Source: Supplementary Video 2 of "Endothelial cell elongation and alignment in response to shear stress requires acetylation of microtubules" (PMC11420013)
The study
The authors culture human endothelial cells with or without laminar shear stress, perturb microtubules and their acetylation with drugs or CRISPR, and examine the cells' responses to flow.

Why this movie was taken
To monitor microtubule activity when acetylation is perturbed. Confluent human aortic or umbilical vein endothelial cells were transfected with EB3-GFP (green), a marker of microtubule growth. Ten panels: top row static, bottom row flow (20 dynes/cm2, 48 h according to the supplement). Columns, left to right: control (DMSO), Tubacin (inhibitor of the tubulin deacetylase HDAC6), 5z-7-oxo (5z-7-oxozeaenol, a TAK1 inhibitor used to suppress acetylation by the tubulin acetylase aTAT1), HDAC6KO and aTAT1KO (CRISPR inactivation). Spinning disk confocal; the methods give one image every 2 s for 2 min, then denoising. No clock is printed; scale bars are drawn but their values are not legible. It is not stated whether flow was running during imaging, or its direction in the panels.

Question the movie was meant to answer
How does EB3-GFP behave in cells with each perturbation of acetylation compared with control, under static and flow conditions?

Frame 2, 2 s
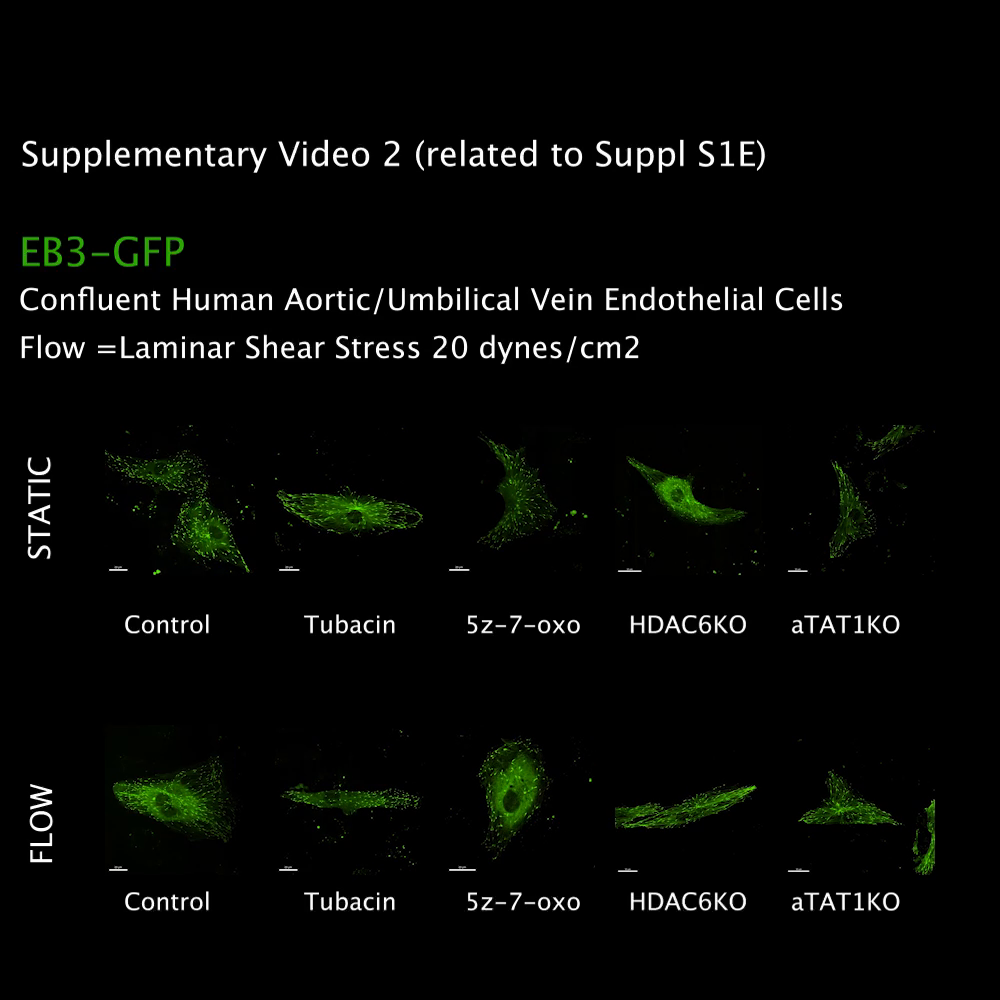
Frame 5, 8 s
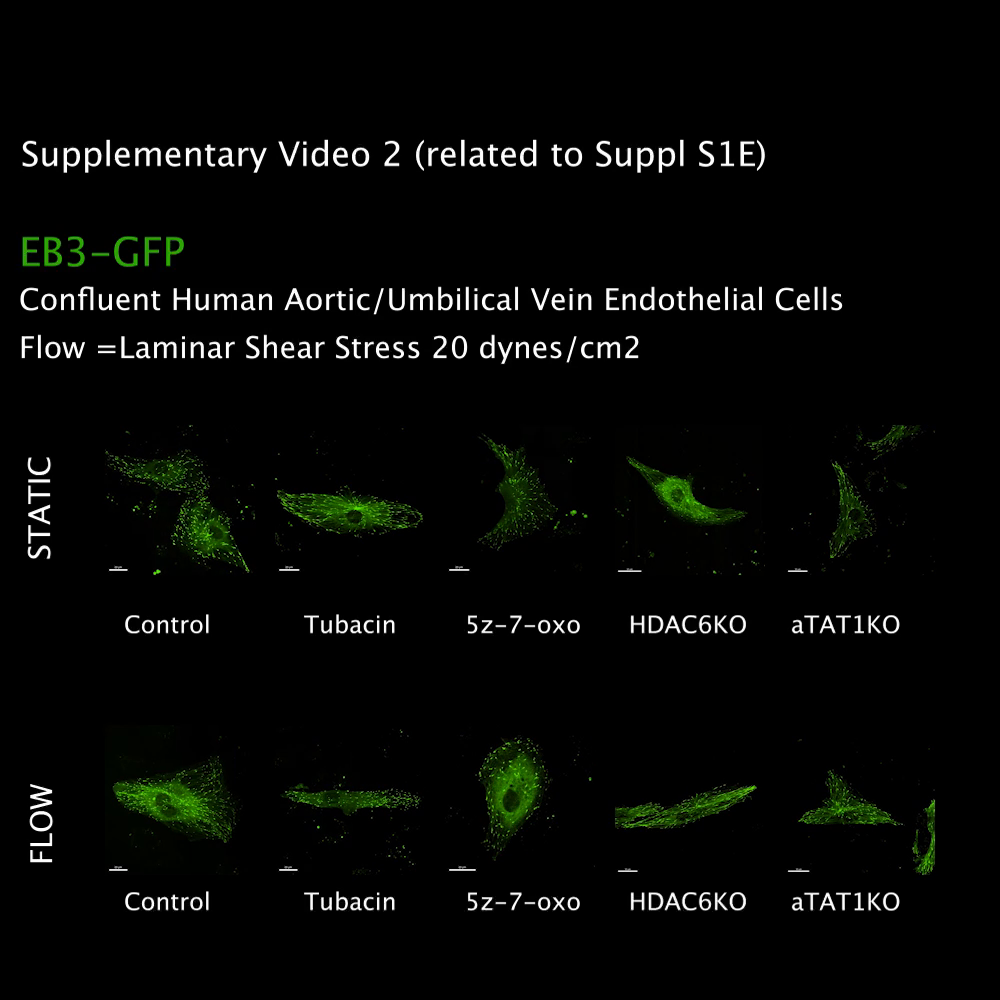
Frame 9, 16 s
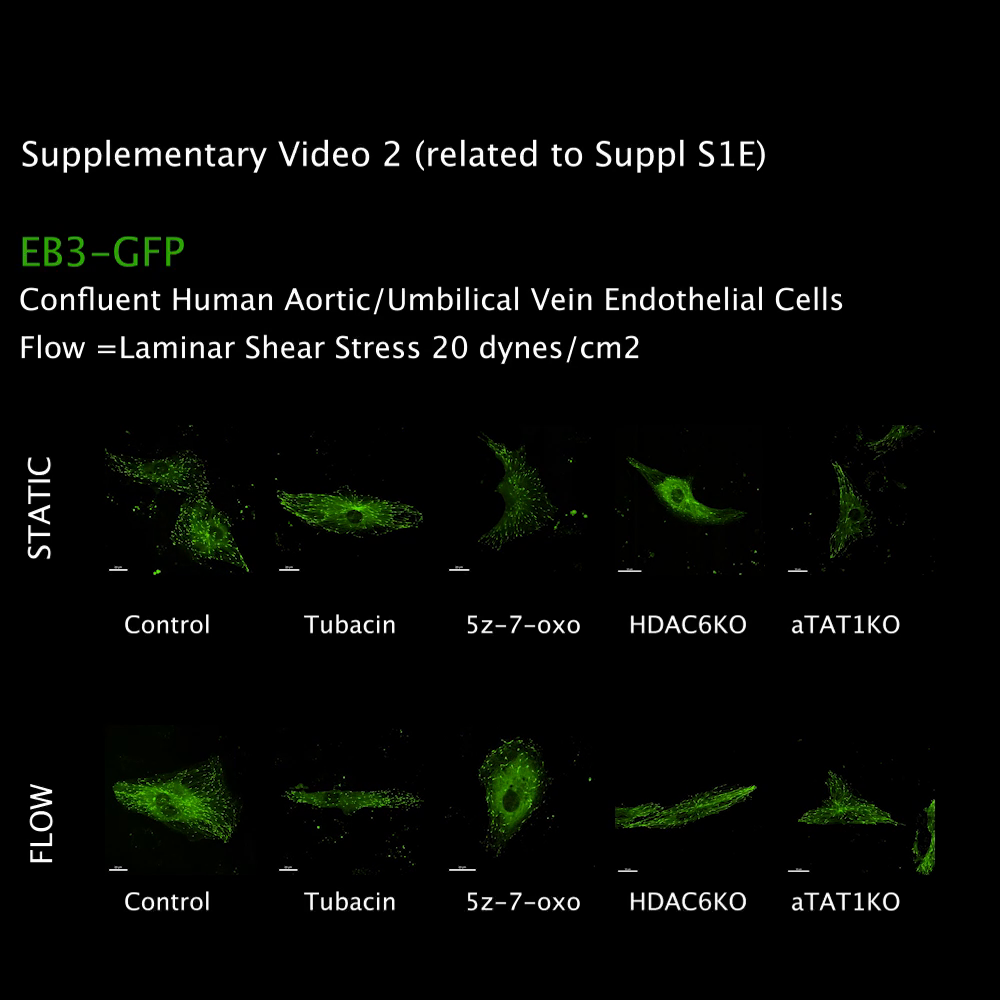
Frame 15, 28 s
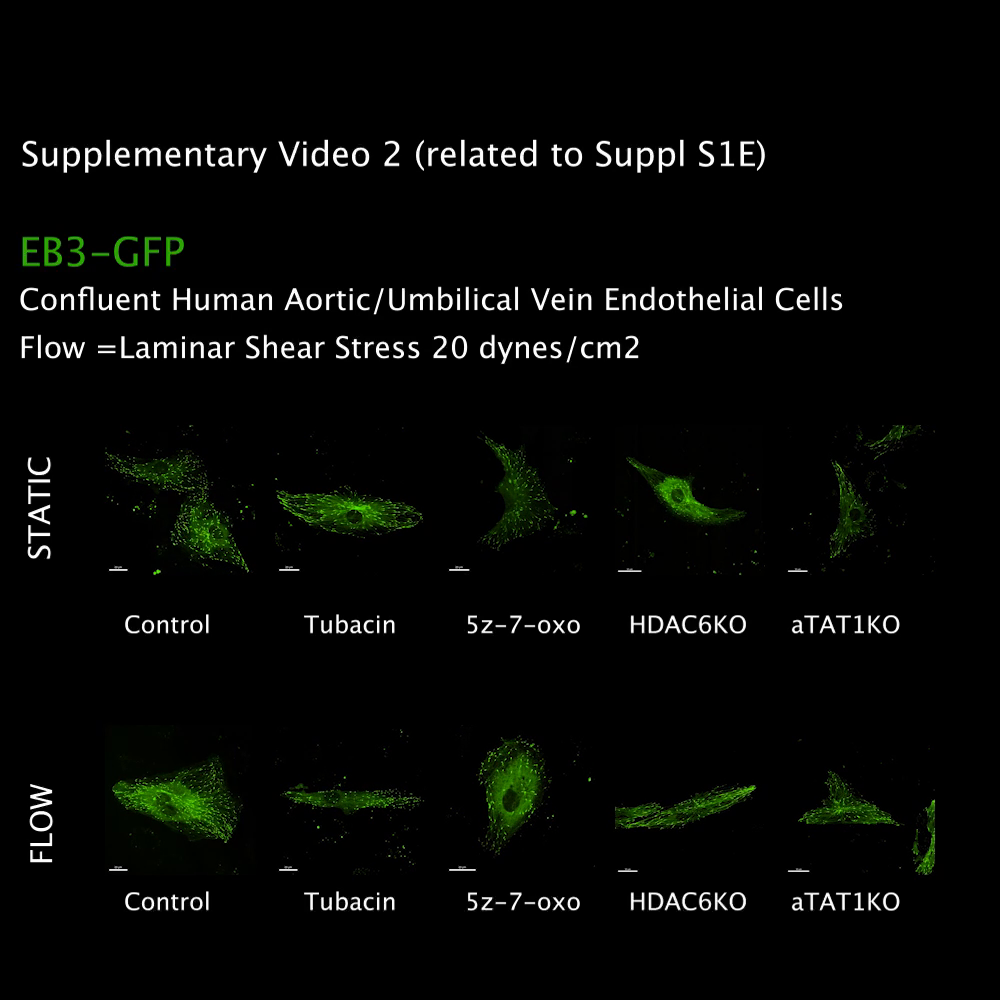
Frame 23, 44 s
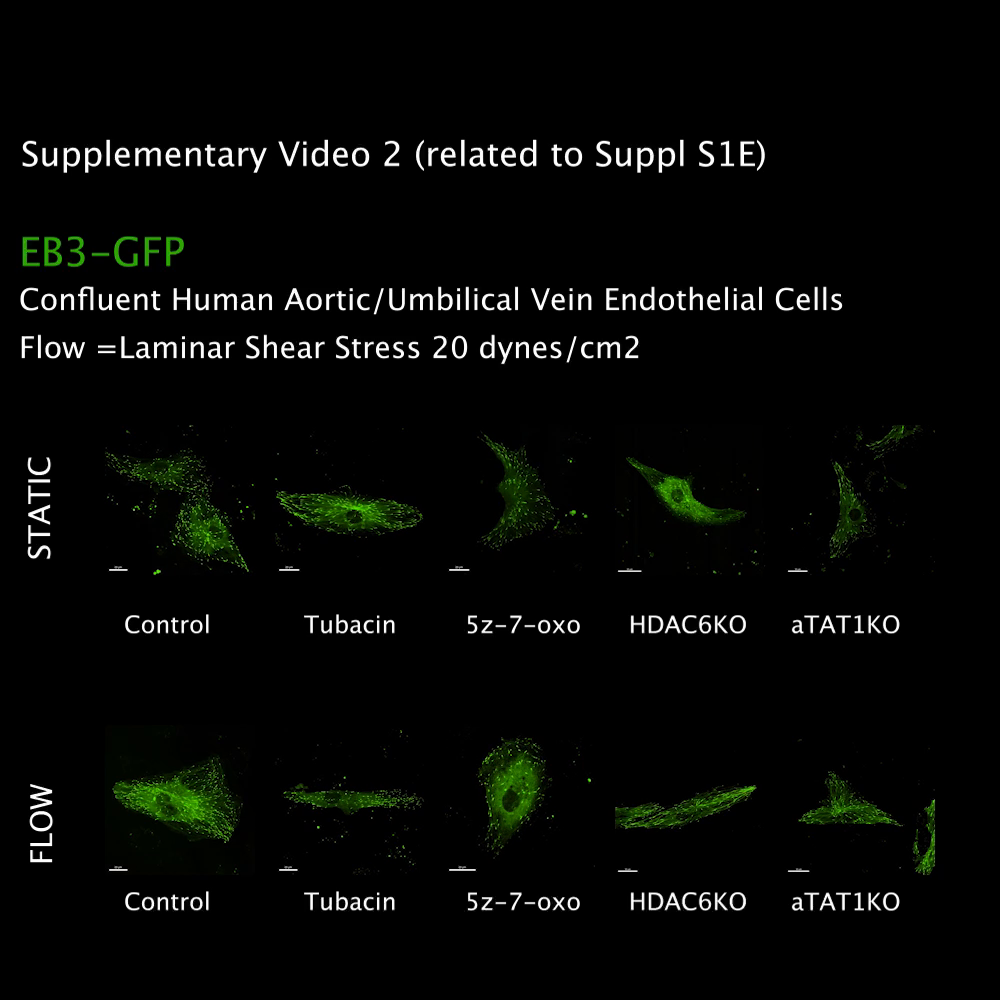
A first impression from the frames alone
Microtubule tips creep in HDAC6KO cells but not in Tubacin cells. In the frames, HDAC6KO spots move slowly and many in the static cell hardly move. Speeds recorded in the notes are about 0.10 (static) and 0.14 µm/s (flow), against 0.37 and 0.24 in controls and 0.29 and 0.34 in Tubacin, assuming 20 µm bars and 2 s per frame. Both treatments should raise acetylation, so acetylation alone does not predict the slowing. Inference: HDAC6 protein may have a role beyond its catalysis. Alternatives are heavy EB3-GFP expression (the static cell is bright and hazy), cell state, or a different frame interval in these panels.

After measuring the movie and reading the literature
Microtubule tips creep in two HDAC6-knockout recordings
In 2 of 2 HDAC6-knockout recordings (one per condition), growing microtubule tips moved about two to four-and-a-half times more slowly per frame than in the matching control and Tubacin panels, but with so few cells, and the frame interval and labelling level unverified, the cause is untested.

First, what could not be tested: true frame intervals, EB3-GFP level, and any second HDAC6-knockout cell per condition. Without these no cause can be assigned.

EB3-GFP marks growing microtubule ends, so comet displacement reads growth rate. In 2 of 2 HDAC6KO recordings, one static and one flow, comets were slower than in all 12 other cell regions without a microtubule drug: 0.084 and 0.121 µm/s, against 0.374 and 0.233 in the matching controls and 0.288 and 0.338 in Tubacin, assuming 20 µm bars and 2 s frames. The contrast is 4.5-fold static but only 1.9-fold against control in flow. Kymographs agree, and injected fast comets were measured as fast, though dim ones were often missed. Video12, which by shape is the same static cell at native resolution, gives 0.082 against 0.362 in native Tubacin flow: a confirmed measurement, not a replicate. Against four control recordings the difference is not significant (p=0.13), and the flow value lies inside their linear prediction interval.

Three causes compete. One is the cell or batch: Video12 shows EB3-GFP along whole microtubules, aTAT1KO flow cells are also slow (0.17), and no Cas9-only control is shown. But mean brightness does not predict speed: the flow control is as bright as static HDAC6KO and moves faster. Also, aTAT1KO static cells are near Tubacin. The second is HDAC6 loss or its large, chronic acetylation, roughly 90-fold in Fig 6H. The third is a shorter real interval in these panels. Control panels loop at 59 and 55 frames; in Video12 debris moves less per frame and comets take longer to pass their own length, and flow HDAC6KO comets are long rather than short. Against it, Methods give 2 s for 2 min, Video12 has 61 frames, and the nocodazole cell shows a similar comet ratio.

A non-catalytic HDAC6 role is therefore untested. Tubacin and knockout differ in duration, probably in acetylation, and perhaps in cell source, on which the legends are inconsistent.

I viewed Supplementary Figure S1E and Fig 6. The paper reports no comet speeds, and its legend calls EB3 movement similar across treatments, unlike these two recordings. The nearest paper opened reports slower EB3 comets after vorinostat in glioblastoma cells. What is left as new is a lead from two recordings: slow comets with HDAC6 knocked out, not seen in two Tubacin recordings.

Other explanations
1. True slowing from HDAC6 loss or long hyperacetylation, about 27%. For: 2 of 2 recordings slowest; HDAC6 strongly reduced and acetylation roughly 90-fold up in the knockout population (Fig 6G-H); post hoc p=0.02 against 12 other cell regions and p=0.03 against four aTAT1KO regions, which are not independent replicates. Against: one recording per condition, p=0.13 against controls. A non-catalytic role is a subset, about 7%: untested, because Tubacin and knockout were not matched for acetylation, duration or cell source.
2. Shorter real frame interval or slower playback in the HDAC6KO panels, about 23%. For: panels have different lengths and loop; in Video12 outside debris moves less (MSD at lag 20: 0.064 against 0.228 Tubacin and 0.354 nocodazole µm2) and comets need more frames to pass their own excess length (4.0 against 1.2 in Tubacin). Comets in flow HDAC6KO are also long rather than short (3.57 µm against 2.93 and 3.19 in the two controls), where simple slowing predicts shorter ones. Against: Methods state 2 s for 2 min; Video12 has the expected 61 frames; no duplicated frames; the nocodazole cell also has a high ratio (5.6); debris is unmatched.
3. Wrong scale, under 3%: the bar would have to stand for roughly 40-90 µm.
4. Tracking or compression artefact, under 3%.

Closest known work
Nearest opened: PMC7899546 (passages). Low-dose vorinostat, thought to act mainly on HDAC6, lowered EB3-GFP growth rate in U87 glioblastoma cells from 9.6 to 6.2 µm/min. Same: EB3 comets slow when HDAC6 activity is lowered. Different: drug not specific to HDAC6, glioblastoma, no knockout. Left as new: only the slow comets in two HDAC6-knockout endothelial recordings, with the cause unknown, and their contrast with Tubacin.
Abstract only, not opened: PMC3672205 (search), VEGF in HUVECs suppresses microtubule dynamics, lengthens EB1 comets and puts EB1 along the lattice: lattice decoration need not mean overexpression.
Opened, no match: PMC3496684.
Memory only: Zilberman et al. 2009 J Cell Sci, recalled as inhibition slowing dynamics and knockdown not, the reverse of this pattern; the title search did not return it. A lead, not a test. 9 searches in all.

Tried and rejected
- Duplicated or interpolated frames in the HDAC6KO panels: none found; the 2-frame alternation is shared across panels. Smooth resampling is not excluded.
- Comet length as a clock: in the composite it is resolution-limited; at native resolution it leans towards a shorter interval, but the nocodazole cell behaves alike.
- Debris as a clock: leans towards a shorter interval or a generally sluggish sample; unmatched.
- Brightness as the cause: not supported by panel means, display scaling unknown.
- Bleaching: 19% in flow HDAC6KO, 8% in static; no clear link.
- Significance against controls: p=0.13.
- A native flow HDAC6KO file was not found among the four movies opened; by inferred file order it lies beyond Video15.

